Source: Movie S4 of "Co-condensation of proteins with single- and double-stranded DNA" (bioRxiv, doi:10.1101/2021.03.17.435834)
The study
The authors combine optical tweezers, a microfluidic flow chamber and scanning confocal fluorescence microscopy to study in vitro how the protein Fused-in-Sarcoma (FUS) interacts with single DNA molecules. There are no cells.

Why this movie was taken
It tests FUS on double-stranded DNA. One lambda phage DNA molecule (contour length about 16.5 µm) is attached by one end to a streptavidin-coated polystyrene bead held in an optical trap; the other end is free and buffer flow stretches the DNA. With the flow kept on, bead and DNA are moved into a channel containing 100 nM purified full-length FUS-EGFP. Grey level is FUS-EGFP fluorescence; the DNA itself is not labelled. Free FUS-EGFP in solution also gives background signal. Single narrow panel; the bead (about 4 µm) appears to be at the top edge. Imaging about 1 frame per s; the clock reads 34 sec in the last frame. The scale bar is probably 2 µm, as in the matching figure.

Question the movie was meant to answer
Where does FUS-EGFP signal appear relative to the bead and DNA, and does its distribution change over time?

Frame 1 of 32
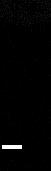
The system is a single lambda phage DNA molecule, about 16.5 µm of double helix, tethered at one end to a trapped bead and pulled downstream by flow, and a purified protein, FUS-EGFP, that it is about to meet. FUS is an RNA- and DNA-binding protein that acts in transcription, RNA processing and DNA repair. Its folded RNA-recognition and zinc-finger domains and its RGG-rich regions contact nucleic acids, while its disordered, prion-like N-terminus supports FUS–FUS attraction and, at sufficient concentration, condensation. At 100 nM, FUS is below the micromolar range where it usually condenses in bulk, so the experiment asks what DNA adds.

Drag tension in a tethered chain is highest at the bead and falls to almost zero at the free end, which is therefore the slackest part. If FUS merely coats DNA, the signal should lengthen into a line; if bound FUS can also bridge DNA segments, it could gather the slack end into a compact body.

For now, neither the DNA path nor the surrounding solution shows FUS-EGFP above the dark level, with only a barely detectable haze near the bead. The bead and DNA have probably not yet entered the protein channel. Since the DNA is unlabelled, its extension cannot be judged yet.

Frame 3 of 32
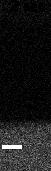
The tether is now meeting its protein: free FUS-EGFP has arrived in the surrounding solution, seen as an even grain far downstream of the bead, while the region nearer the bead is still almost dark. The main rise is complete within about a tenth of a second of scanning, after only a trace of extra signal before it. That is much faster than diffusion could carry protein across a channel, so it fits the bead and DNA being moved into the FUS stream.

The edge runs across the DNA axis, whereas an interface between laminar streams should run along the flow. It is therefore probably a moment in time, with the confocal scan reaching the downstream lines after the protein arrived, rather than a real gradient along the DNA.

Within the lit region, FUS-EGFP forms no line or spot above the grain, so no binding or condensation on DNA can be detected yet. Either few molecules have bound in this brief exposure, or their signal is lost in that of free protein.

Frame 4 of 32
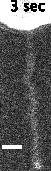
FUS-EGFP is now binding along the double helix: within about a second it traces a faint, nearly continuous path from the bead down to a brighter spot. Free protein fills the solution evenly, supporting the earlier reading that the edge marked arrival time. Binding along the whole length suggests largely sequence-independent contacts, probably through the RGG-rich and folded nucleic-acid-binding domains. In bulk assays FUS holds a short double-stranded DNA only weakly, with an apparent dissociation constant of about 1.2 µM (PMC4551922), so a visible coat at 100 nM probably reflects many sites, perhaps helped by contacts between neighbouring FUS molecules.

The visible path spans roughly 13 µm if the bar is 2 µm, about 80% of contour length. This is a minimum, because the bead's FUS-EGFP glow spreads beyond its surface and hides the first part of the tether. Flow therefore still stretches the DNA and coating has not shortened it greatly. Its blurred, slightly wavy course fits a chain fluctuating sideways during the scan.

The terminal spot probably marks the free end, where low tension lets DNA coil and carry more FUS per unit length. It could be simply a coated coil or the start of FUS-mediated condensation; shortening over time would favour the latter. The bead's intense signal suggests FUS-EGFP adsorbed to its surface.

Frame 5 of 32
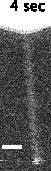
The FUS-coated DNA stays largely extended, but its free end may be starting to draw in. The terminal FUS-EGFP spot now sits about 0.5 µm closer to the bead's earlier position and looks slightly denser, while the strand between remains a faint, continuous line. The bead's bright border has spread about 0.3 µm downstream, probably because FUS-EGFP keeps adsorbing to its surface; beads newly exposed to FUS in the same paper's Movie S5 widen in a similar way. A small bead displacement is not excluded, but it should have carried the spot downstream, so a spot moving the other way is more suggestive of shortening.

One step of this size could still be thermal motion of a slack chain end or a change in flow. If it continues, the likely mechanism is that FUS molecules on neighbouring DNA segments attract each other and bridge them, reeling strand into the end where tension is too low to resist. The strand has not clearly brightened, but one second is too short to tell whether its coating is complete.

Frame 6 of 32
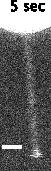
The free end of the DNA is now drawing in steadily, which supports FUS-mediated condensation over a passively coated coil. The terminal FUS-EGFP spot has moved about 0.7 µm closer to the bead, the second step in the same direction and larger than the first, so thermal motion of a slack end is a less likely explanation. The spot has also become brighter and larger, as expected if incoming DNA carries its bound FUS with it, although direct recruitment from solution could add to this. Its ragged, sideways-streaked shape probably means that it swings in the flow while being scanned.

The strand between bead and spot stays faint and fairly straight, so DNA shortens by accumulating at the tip rather than by crumpling along its length. A drop in flow could also let the end recoil, but should slacken the strand more generally. Probably, FUS–FUS attraction bridges DNA segments and pulls in adjacent strand against drag, starting where tension is lowest.

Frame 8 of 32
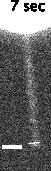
The FUS-coated DNA keeps reeling in from its free end: the terminal FUS-EGFP body has moved about 1 µm closer to the bead in two seconds, while the bead's glow has spread only slightly. That leaves roughly 10.8 µm of visible strand, and the rate of about 0.5 µm per second resembles the earlier steps. Four successive steps in one direction make random motion of a slack end very unlikely. At this rate some 1.5 kilobases of extended DNA would enter the tip each second, probably because FUS–FUS attraction repeatedly captures the adjacent low-tension strand.

The body brightened strongly after one second but now appears as a thin sideways streak. It probably has not lost its FUS; swinging in the flow, it was caught by only a few scan lines or lay partly out of focus, so single-frame size is a poor measure of its content.

The strand itself is now loading more FUS-EGFP: its signal per unit length is roughly a third to a half above that of the first seconds. More FUS has probably bound, so coating was not complete at first contact, although slightly slacker DNA or better focus could add to this. The strand stays extended, showing that flow still stretches it and that condensation remains confined to the tip.

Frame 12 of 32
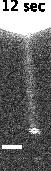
The FUS-coated DNA keeps condensing from its free end, but more unevenly and, on average, more slowly than before. The terminal FUS-EGFP body barely advanced for about two seconds, then moved toward the bead in two clear steps. The net gain is about 1.2 µm in five seconds, roughly half the earlier rate, leaving about 9.6 µm of strand. About 4 kilobases have probably entered the body.

The pause could be chain fluctuation hiding steady uptake. Alternatively, drag on the growing body may tension the adjoining strand, so that FUS–FUS bridges must capture DNA against a larger load. Longer tracking is needed to tell these apart.

The body now appears rounded and compact, about 1 µm across, so the earlier thin streak was indeed incomplete sampling, not FUS loss. The strand stays faint and extended, which argues against a general loss of flow. Isolated bright lines lasted a single scan, and probably came from FUS-EGFP clusters drifting past, not new condensation sites.

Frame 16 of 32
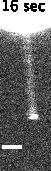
The FUS-coated DNA keeps condensing from its free end, now without a pause: the terminal FUS-EGFP body moves toward the bead every second, by about 0.2 to 0.5 µm. It gains roughly 1.4 µm in four seconds, leaving about 8.2 µm of strand and adding some 4–5 kilobases to the body. This pace, faster than the previous average, weakens the idea that drag on the growing body progressively stalls uptake; the earlier pause was more likely chain fluctuation or irregular capture.

The body is more solidly bright yet still only about 1 µm across, so several micrometres of DNA are probably packed with their bound FUS into a compact condensate. Display saturation hides how much FUS it gains.

The strand remains faint, straight and extended, so flow still pulls on it. A brighter fringe just bead-side of the body may be slack strand about to be captured, but sideways fluctuation during the scan could also produce it.

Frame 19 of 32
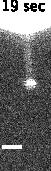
The FUS-coated DNA keeps condensing from its free end, then shortens abruptly. The terminal FUS-EGFP body first advances at its earlier pace, about 0.3 and 0.5 µm in successive seconds, and then moves some 2.5 µm toward the bead within one second. The bead edge stays in place, leaving about 4.8 µm of visible strand.

If all of that shortening is uptake, roughly 7 kilobases entered the condensate in that second, about five times the usual amount. The body might have bridged to a more distant, fluctuating segment and taken in the intervening loop at once. However, its FUS-EGFP signal does not rise with the jump, although 2.5 µm of coated strand should have added about half again; the coat of the captured DNA may have been partly lost, or the loop may lie out of focus. A brief fall in flow could instead have let the tether recoil, but the remaining strand then should have brightened by about half, and it does not clearly do so. A body that drifts back downstream would favour recoil; one that stays put would favour capture.

The body remains compact and rounded, a little over 1 µm across. The remaining strand is still coated and fairly straight, with no second condensate.

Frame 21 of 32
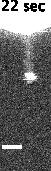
The condensate holds its new position after the abrupt shortening, then resumes moving toward the bead. The terminal FUS-EGFP body stays put for about a second, then advances roughly 0.7 µm, leaving about 4.1 µm of visible strand. Because it does not drift back downstream, a brief dip in flow now looks unlikely, which favours capture of a DNA loop. FUS-mediated loop capture still lacks direct support, because the body did not brighten with the jump, and a lasting drop in flow is not excluded. In another DNA-bridging protein, ParB, stretching such condensed DNA releases loops of hundreds of nanometres at a time (PMC11317135), so large discrete steps are plausible.

Pausing and then advancing fits irregular capture of DNA by FUS–FUS bridges. Roughly two-thirds of the originally visible tether has now shortened, yet the body remains little more than 1 µm across, with ragged edges that probably reflect swinging during the scan.

The strand beside the body still carries FUS-EGFP but looks broad and diffuse, suggesting sideways fluctuation under low tension. Flow slows in the wake of a bead, so drag this close to it is probably weaker, which would favour continued uptake.

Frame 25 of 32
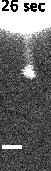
The condensate now takes up DNA much more slowly. For about three seconds, the longest pause so far, the FUS-EGFP body only shifts back and forth by up to 0.2 µm, with no net gain. It then moves about 0.5 µm toward the bead in the last second, leaving roughly 3.6 µm of strand. That step exceeds the preceding jitter, so it probably marks renewed uptake, but only one frame supports it.

The pause weakens my suggestion that weaker drag near the bead would favour continued uptake. Capture by FUS–FUS bridges may be near balance with tension set by drag on the condensate, or may simply be intermittent. The body does not lose ground overall, so captured DNA stays bound, as expected if many weak bridges act together.

The strand remains faint and diffuse, still coated but not condensed. The body looks slightly larger, about 1.4 µm across, though swinging during the scan could account for this.

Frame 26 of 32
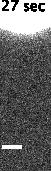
The condensate and its remaining tether leave the visible DNA path within one second. Both the FUS-EGFP body and the faint coated strand, about 3.6 µm long a second earlier, are gone, while the bead edge and the grain of free protein are essentially unchanged. The body cannot simply have dissolved: that should have released DNA and left a FUS-coated strand stretched by flow.

Three explanations remain. The last strand may have collapsed in one step, like the earlier 2.5 µm jump, pulling the condensate onto the bead, where saturated FUS-EGFP signal would hide it. The DNA may have broken or detached, letting flow carry the condensate away between scans; because no coated stub remains beside the bead, the break would have to lie at or close to the attachment. Or the short tether may have swung out of the focal plane. No bulge on the bead margin shows an arrival, and a body released into the flow could leave the field too fast to be caught. Reappearance would support swinging; continued absence would leave capture and loss unresolved.

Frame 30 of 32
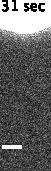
The system has not visibly changed over these four seconds: neither the condensate nor any FUS-coated strand returns, and the bead edge shows no new bulge. Earlier, the swinging condensate was streaked or blurred but stayed visible from frame to frame, so sustained absence makes a brief swing out of focus unlikely. A lasting displacement above or below the focal plane is still possible. Final capture onto the bead, hidden by its saturated FUS-EGFP signal, and loss of the DNA into the flow both remain open. The steady pull toward the bead makes capture plausible, but the frames cannot decide.

Free FUS-EGFP still fills the solution evenly without forming any lasting body where the tether was. This fits the view that, at 100 nM, DNA supplied the scaffold that concentrated FUS. Two bright lines away from the bead each last a single frame, so they are probably small FUS-EGFP clusters drifting past rather than the condensate returning.

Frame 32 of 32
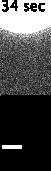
The system has not visibly changed: no condensate or FUS-coated strand reappears, the bead's FUS-EGFP margin keeps its outline, and free protein still fills the solution evenly. The abrupt blackness downstream in the last frame is not loss of FUS-EGFP. Its signal drops to nothing along one scan line, so acquisition most likely stopped mid-frame.

Absence for about seven seconds makes swinging out of focus still less likely, but capture onto the bead and loss into the flow remain unresolved.

Overall, FUS-EGFP coated the DNA within about a second, with the coat brightening further over the next few, and gathered at its free end into a compact body that moved toward the bead. The visible tether shortened from roughly 13 to 3.6 µm despite flow. FUS–FUS attraction bridging DNA segments, starting where tension is lowest, probably drove this; such bridging is shown in the same paper's Movie S6, where two double-stranded DNA strands zip together in FUS. The unlabelled DNA leaves its packing inferred. Irregular pauses and advances suggest intermittent capture of strand, although the largest jump brought no visible gain of FUS in the body.

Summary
Flow stretches one lambda DNA molecule from its bead, so tension is lowest at the free end. Free FUS-EGFP arrived at about 2 s and coated the visible strand by about 3 s; the coat then brightened by roughly a third by about 7–8 s and stayed near that level. From 4 s, FUS-EGFP concentrated at the free end, and this body moved toward the bead while the strand between stayed extended. About 13 µm of visible strand fell to about 8.2 µm by 16 s. After a sudden 2.5 µm shortening at about 19 s and a later pause, it was about 3.6 µm at 26 s. These lengths are minimal, because the bead's glow hides the first micrometre or so of tether. FUS–FUS attraction bridging DNA segments probably captured adjacent strand against drag, making a FUS–DNA condensate. At about 27 s, body and strand disappeared together and did not return by 34 s. Capture onto the bead and loss into the flow both remain possible; a lasting move out of focus is less likely. The final downstream blackness is probably an unfinished scan.

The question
The movie answers this clearly for distribution and only partly for mechanism. FUS-EGFP appears at the bead margin, as a faint continuous coat along the DNA, and as a bright body at the free end (frames 4–5). Its distribution changes: the coat brightens early and shortens, while the body grows, compacts and advances toward the bead (frames 6–25; compare 5, 16 and 25). This supports FUS-driven condensation of double-stranded DNA from its free end. Bridging as the mechanism is supported by the same paper's Movie S6, where two double-stranded DNA strands zip together in FUS. DNA content is inferred because DNA is unlabelled, and tension was not measured. This movie includes no FUS-free or EGFP-only control. Frames 26–32 do not show the condensate's fate.

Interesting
1. Shortening was intermittent, with pauses and one 2.5 µm jump (frame 19) that did not relax back. FUS may bridge to a distant segment and capture the loop between, but the body did not brighten as the captured coat should have made it do. Confidence is low, since FUS loss, focus or a lasting flow change could contribute. Tracer beads, faster imaging and many tethers would test this.

2. Only the free end held a lasting condensate, although the whole strand was coated. Low tension, not the end itself, is the likelier reason: in the same paper's Movie S5, with both DNA ends held on beads, a condensate appears along the strand when the beads approach and disappears when they are pulled apart. Confidence is moderate, because neither movie displays force. Measuring force at each separation would give the condensation force.

3. The body reached about 1.3 µm across, far more volume than roughly 9 µm of bare double helix occupies. It may be mostly FUS and water, with sparse DNA. Confidence is low because swinging, blur and saturation inflate its apparent size. Unsaturated, calibrated EGFP intensity would give FUS per base pair, and photobleaching recovery would test whether the protein exchanges.

